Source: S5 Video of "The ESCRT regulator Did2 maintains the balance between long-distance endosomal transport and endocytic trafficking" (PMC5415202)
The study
The authors delete did2, which encodes a regulator of the ESCRT membrane-remodelling machinery, and use live fluorescence imaging to test what Did2 does in endosome traffic in hyphae, where early endosomes travel along microtubules.

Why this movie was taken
To look at one of the motors that carries early endosomes. Kin3 is a kinesin-3 that moves towards microtubule plus ends; it is tagged with three copies of Gfp (Kin3G3, functional fusion). Top: hypha with the wild-type did2 allele (wt). Bottom: hypha with did2 deleted (did2Δ). Contrast appears inverted, so darker means more Kin3-Gfp. Hyphae for the matching figure were filmed 6 h after induction of filamentous growth. Exposure 150 ms; printed clock in seconds, 0 to about 21.9 s; display 5 frames/s. Arrowheads, where shown, are author marks on example particles. The caption gives a 10 µm scale bar, not visible in the two frames checked. No label shows which end is the growing tip.

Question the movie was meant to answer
How does Kin3-Gfp signal look and behave in hyphae with and without did2?

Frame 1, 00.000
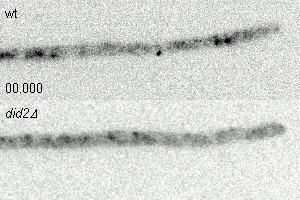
Early endosomes in *Ustilago* hyphae serve as shuttles over long distances: kinesin-3 (Kin3) pulls them toward microtubule plus ends, and dynein pulls them back. Other work shows that these endosomes also carry mRNAs and ribosomes as well as membrane cargo, and that this traffic supports polar growth. As endosomes mature, ESCRT proteins bud cargo-laden vesicles into their lumen, and Did2 helps regulate the ESCRT-III step. The experiment asks whether a motor on the outer face of the endosome still associates and moves normally without that regulator. A change in endosomal lipids or proteins could plausibly alter motor loading.

In the wild-type hypha, Kin3-Gfp is concentrated in compact foci, including a close pair toward the visible hyphal end, one at the cell edge midway along and clusters farther back. These are probably motors gathered on endosomes, some perhaps grouped. In the *did2Δ* hypha, Kin3 is still present, but it appears more evenly spread, with only a few weak foci standing out. That spread could be unbound motor, out-of-focus or moving endosomes, or cellular background, and display scaling may differ between the panels. One frame cannot show which foci move, so motility and any recruitment defect remain open.

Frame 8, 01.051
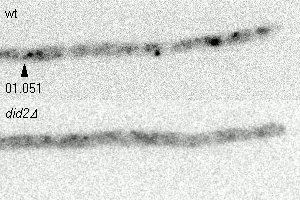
Kin3 in the wild-type hypha is now visibly on mobile particles. One focus runs rearward, away from the visible end, by nearly two hyphal widths. It crosses a lingering rear patch at about 0.3 to 0.6 s, where the two add up to one strong focus, and has come out behind it by 1.05 s; the arrowhead sits just behind this mobile focus. Near the visible end, the close pair draws together into one larger focus by about 0.6 s, as endosomes meeting or passing on neighbouring tracks would; overlap cannot be told from fusion. Further foci then emerge toward the end, while the edge focus halfway along barely moves, so not all Kin3 is travelling.

Direction alone does not identify the active motor: in *Ustilago*, kinesin-3 rejoins endosomes while dynein hauls them [PMC4148197], and microtubule polarity here is unmarked.

In *did2Δ*, faint Kin3 patches shift from frame to frame, but none forms a strong focus or a clear run. Weaker motor loading on endosomes would fit, though dim moving particles may be hidden by the diffuse signal.

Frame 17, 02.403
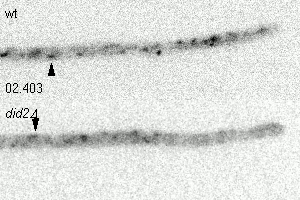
Wild-type Kin3 now rides particles in both directions through the rear part of the hypha, probably on a shared microtubule array. The arrowed particle makes a sustained run toward the visible hyphal end, covering roughly two hyphal widths in 1.35 s without a clear pause. The strong focus that had been running rearward meets it near 1.2 s, splits from it by 1.35 s, then weakens and stalls within about half a hyphal width. Whether the arrowed particle came from behind or budded away from that focus cannot be decided. The new strong focus at the rear edge of view gathers by about 1.5 s from Kin3 already lying there, and it lingers.

Toward the visible end, the large cluster loosens into several foci, as endosomes moving apart would, while the edge focus stays put.

In *did2Δ*, the authors now mark a faint Kin3 patch. A similar patch has been present nearby since about 1.5 s with little net displacement. Some Kin3 may therefore still gather on endosomes without Did2, but weakly, and no directed run is established yet.

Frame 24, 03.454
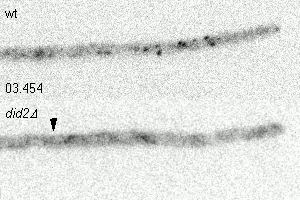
Deleting *did2* does not stop all transport of Kin3-bearing particles. The marked patch advances about one hyphal width toward the visible end in 1.05 s, stands out best near 3.15 s, then fades. That is the first directed run without Did2. It relies partly on the authors' tracking, but steady progress favours microtubule-based hauling over diffusion. Its pace resembles the wild-type run toward the same end, so the weak signal may reflect fewer motors per endosome rather than slow motors, though one dim particle cannot settle this.

In wild type, the arrowed particle slows and sinks into the background after 3.0 s, perhaps leaving focus. Ahead of it, two other Kin3 foci converge: one moves steadily toward the visible end, while the other moves rearward and slows as the gap closes. Both carry Kin3 despite opposite directions, as expected if the motor stays on endosomes that dynein returns. The edge focus remains stationary, and the diffuse forward cluster resolves into compact foci.

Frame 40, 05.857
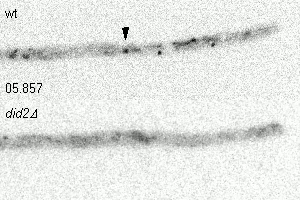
A wild-type endosome now makes a long rearward run with Kin3 aboard, covering nearly four hyphal widths from 4.2 to 5.86 s. The arrowed particle leaves a cluster that had gathered just forward of the stationary edge focus, passes that focus near 4.7 s and keeps going without a clear pause. From about 5.3 s a stronger focus follows it, less than a hyphal width behind, so two endosomes probably share the track. At 5.86 s the leader meets a focus coming the other way. Such sustained progress implies a motor hauling it along a microtubule. Dynein could be doing this with Kin3 as passenger, but unmarked polarity leaves that a guess. The edge focus and another farther forward stay put, so immobile Kin3 sits beside active traffic. The remaining cluster stretches into a streak, probably endosomes strung along a track or blurred by movement during exposure.

In *did2Δ*, the marked patch advances about half a width more by 3.9 s, where it reaches a lingering patch and loses its mark. A compact focus stands out there at about 4.2 to 4.4 s before the signal blurs again, so Kin3 can concentrate without Did2, if briefly. No run of comparable length follows. The wild-type run is clearly faster than this mutant run, though it goes the opposite way.

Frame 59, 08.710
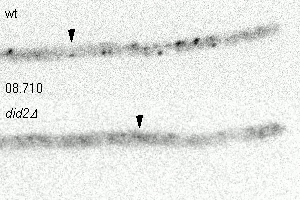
Wild-type endosomes keep Kin3 aboard through very long runs. The arrowed particle continues rearward for nearly four more hyphal widths, without reversing. It averages about two-thirds of its earlier pace, because it slows near 6.6 to 7.0 s, where the focus following it catches up and the two overlap. It then speeds up again and pulls away, and a fainter focus stays behind at that spot, as if one of two endosomes had stalled. By 8.7 s the runner slows and fades, perhaps leaving focus. Such pace changes could reflect changing motor engagement or drag from other organelles. Farther forward, the streak resolves into separate foci. Two strong ones barely move from about 6.8 s, as do the two stationary foci noted earlier, so some Kin3-bearing endosomes are probably parked or captured. Yet another faint focus runs rearward past them from near the visible end, covering over three hyphal widths by 8.4 s.

In *did2Δ*, a second marked Kin3 patch is clearest near 7.2 s, then advances nearly one and a half hyphal widths toward the visible end by 8.7 s. It dims in mid-run but stands out again at 8.4 to 8.6 s. This strengthens the case for directed transport without Did2. Its pace is only modestly below the wild-type average here, so the sharper difference remains weak particle-bound Kin3, consistent with reduced motor loading but not proof of it.

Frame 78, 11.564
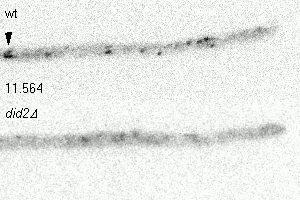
Without Did2, a Kin3-bearing particle now makes its clearest run so far. The marked patch advances another one and three-quarter hyphal widths toward the visible end by 10.06 s, at a pace close to the wild-type run, and it stands out as a compact focus for much of the way. It remains traceable a little farther, to about 10.4 s, after the mark is gone. Steady progress over about 3 s is hard to explain by diffusion, so a motor is probably hauling it. Kin3 elsewhere in this hypha remains diffuse, so weak particle signal, rather than slow transport, is still the clearer difference.

In wild type, the arrowed particle continues its rearward haul, still carrying Kin3. It covers about four and a half more hyphal widths, then slows as it reaches the lingering rear focus. Its signal strengthens from faint to one of the strongest by 9.6 to 10.2 s, supporting my guess that it had drifted out of focus rather than lost its motors, though meeting another Kin3-bearing endosome could also add signal. From about 10.5 s it is drawn out longer than motion blur would make it, so two endosomes may be travelling in tandem.

Farther forward, the rearward of the two strong foci I called parked joins its neighbour by about 10.2 s, before the signal spreads out along the hypha. That stop was therefore a pause; the edge focus remains fixed.

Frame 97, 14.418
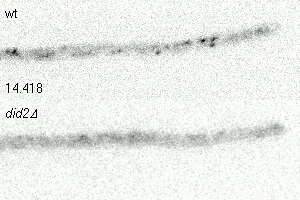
Without Did2, a Kin3-bearing particle now appears to travel rearward, the opposite way from the earlier marked runs, so the deletion probably leaves bidirectional transport possible. The patch is a compact focus at about 12.0 to 12.5 s, then retreats just over one hyphal width from 12.3 to 13.7 s while fading into the diffuse Kin3, so its later course depends heavily on the authors' arrow. Its pace is somewhat below that of wild-type rearward runs, but one short, faint track cannot establish a speed defect.

In wild type, the arrowed particle slides past the lingering rear focus and is marked to the rear edge of view by 11.9 s, so its haul was not ended by that focus. Kin3 particles also meet repeatedly in the rear region. One moving toward the visible end crosses a rearward one near 12.4 s and a second near 12.9 s. In the second crossing the two lie on opposite sides of the hypha and separate cleanly, which fits endosomes on separate microtubules better than fusion. The edge focus and strong forward cluster largely hold their places, so persistent stationary Kin3 still coexists with traffic.

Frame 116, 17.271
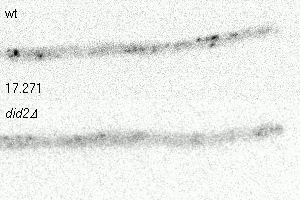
Without Did2, a second marked Kin3 particle travels rearward, and farther than the first, so the case for transport in both directions is stronger. It covers about two hyphal widths between 14.7 and 16.4 s, fastest in the middle of the run, and is clear when the marking stops. From about 17.0 s a patch at that same place edges back toward the visible end, possibly the same endosome reversing after a short pause. Another weak Kin3 patch near the visible end lingers from about 15.9 s, so some particles may also halt there.

In wild type, the edge focus that had stayed fixed since the start sets off rearward after about 15.2 s. It moves nearly one hyphal width by 15.9 s, at a pace typical of transport, until it meets a focus coming the other way. It was therefore probably a long-paused endosome that re-engaged a motor, with its Kin3 still aboard. Another unmarked focus, in the rear half, moves steadily toward the visible end, about three widths in 2.4 s, a pace close to the mutant run, while one moves rearward toward the strong rear focus. The strong forward cluster also begins to creep toward the visible end. Comparable pace with much fainter Kin3 still fits fewer motors per endosome.

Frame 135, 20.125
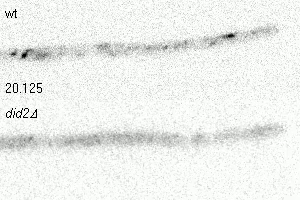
Without Did2, a Kin3 particle now makes a short run toward the visible end and then stalls. The patch at the end of the earlier rearward track advances steadily, about half a hyphal width between 17.3 and 18.0 s, sharpens into a compact mid-hyphal focus at 18.0 to 18.8 s and barely moves after that. If it is the particle marked before, the endosome has reversed, which would need both directions of transport to be available to it. The lingering patch near the visible end spreads out. A pale zone persists along the otherwise evenly filled hypha, joined by another at 20.1 s. Large organelles, perhaps vacuoles, probably exclude signal there, as expected if much of it is cytosolic, either unbound Kin3 or background fluorescence.

Wild-type endosomes keep meeting and gathering Kin3 into strong foci. In the rear, one Kin3 focus travels rearward into the strong focus there by about 18.2 s. Another enters from the opposite side and closes in by 18.6 s, and the group shifts slightly toward the visible end. Farther forward, two strong foci advance and draw together, the rearward one covering about two hyphal widths, to form one very strong focus by 20.1 s. A fainter, faster focus arrives there from mid-hypha at about the same time. Stacked endosomes sharing a track or docking site would explain this; fusion cannot be excluded.

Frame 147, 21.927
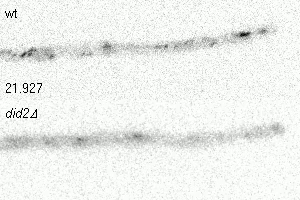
Wild-type Kin3-bearing endosomes are now travelling slowly as a group toward the visible hyphal end. The very strong forward focus creeps steadily, about one hyphal width in 1.8 s, well below the fastest single runs. Several endosomes held together, with motors or drag opposing one another, could produce this. The focus briefly stretches near 21.6 s but stays compact. The rear group instead breaks into weaker, scattered foci, so that gathering was probably transient crowding rather than stable fusion.

In *did2Δ*, two Kin3 foci stand out from about 20.6 s. The rearward one stays put, while the mid-hyphal signal shifts roughly two-thirds of a hyphal width toward the visible end by 21.2 s and then holds, sharpest again at the last frame. It may be one slowly advancing particle or a second one taking over ahead of the first. Kin3 can thus still concentrate locally, partly on paused endosomes. The strongest pale zone has lasted since about 18.8 s and only partly fills by the end, which fits a slow-moving organelle that excludes the signal.

Overall, motility persists without Did2, while particle-bound Kin3 looks reduced. Confirming lower loading needs an independent endosome marker and matched intensity measurements.

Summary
Kin3 and dynein share early endosomes in *Ustilago* hyphae, so Kin3-Gfp can report endosome traffic in either direction. In wild type, Kin3 stays concentrated in compact foci throughout. A particle runs toward the visible end at 1.05–2.4 s, and another makes a long rearward haul from 4.2 s to the rear edge of view at about 11.9 s, changing pace on the way. Oppositely moving foci cross near 12.4 and 12.9 s. Other foci pause: the edge focus holds until about 15.2 s, then sets off rearward. From 18 s foci gather, and one strong group creeps toward the visible end until 21.9 s.

In *did2Δ*, Kin3 is mostly diffuse, with faint foci. Marked particles still move toward the visible end (2.3–3.9 and 7.1–10.1 s) and rearward (12.3–13.7 and 14.7–16.4 s), and one appears to turn back toward the visible end at 17.0–18.2 s. Without Did2, transport therefore probably persists in both directions, while Kin3 appears less concentrated on endosomes.

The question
The movie answers partly. Kin3-Gfp forms strong, distinct foci in wild type, some moving both ways and some pausing; without Did2 it forms weak foci over a diffuse signal. Sampled wild-type foci rise roughly 1.4 to 2.9 times the local background above it, sampled mutant ones 0.5 to 1.1 times, and blurring the wild-type hypha moderately does not bring it down to the mutant level. The contrast holds from start to end, although both hyphae fade to about half. Movement in *did2Δ* is supported by the marked tracks; the 7.1–10.1 s run and the 17.0–18.2 s turn are also traceable without arrowheads. Reduced motor loading is the likeliest reading, but it is not shown: there is one hypha per strain, no endosome marker, and the mutant hypha may lie in poorer focus. *Ustilago* endosomes carry only about 3–5 kinesin-3 motors [PMC4148197], so losing a few could matter. Speeds look similar, but too few runs are traceable to compare speeds or run frequencies reliably.

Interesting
1. In *did2Δ*, Kin3 signal often looks denser at the visible end than just behind it, whereas the wild-type end is paler. If this is the tip, endosomes may collect there, as they do when dynein cannot bind them [PMC4148197]; Rab5a is also dense at the visible mutant end in a sister movie. Cargo-free Kin3 walking to plus ends is the alternative. Low to moderate confidence, since cell thickness could contribute. Test: co-image Kin3 with Rab5a and dynein at the tip.

2. A mutant particle runs rearward, pauses about half a second, then seems to return at 17.0–18.2 s. In *Ustilago*, kinesin-3-bearing endosomes can change direction by hopping between oppositely oriented microtubules [PMC4148197], and a smaller set of motors might alter how often that happens. Low confidence, because identity through the pause is inferred. Test: count reversals of Rab5a-marked endosomes against their Kin3 intensity in both strains.

3. The wild-type edge focus stays put for about 15 s beside active traffic, then moves off rearward with Kin3 aboard. It may be an endosome held at a cortical or organelle contact, then released. Other work reports that endosomes usually pause and release kinesin-3 before dynein rebinds [PMC4148197]; this one kept its signal through the pause. Confident of the pause and departure, unsure of the cause. Test: endosome, microtubule and dynein imaging in several focal planes.

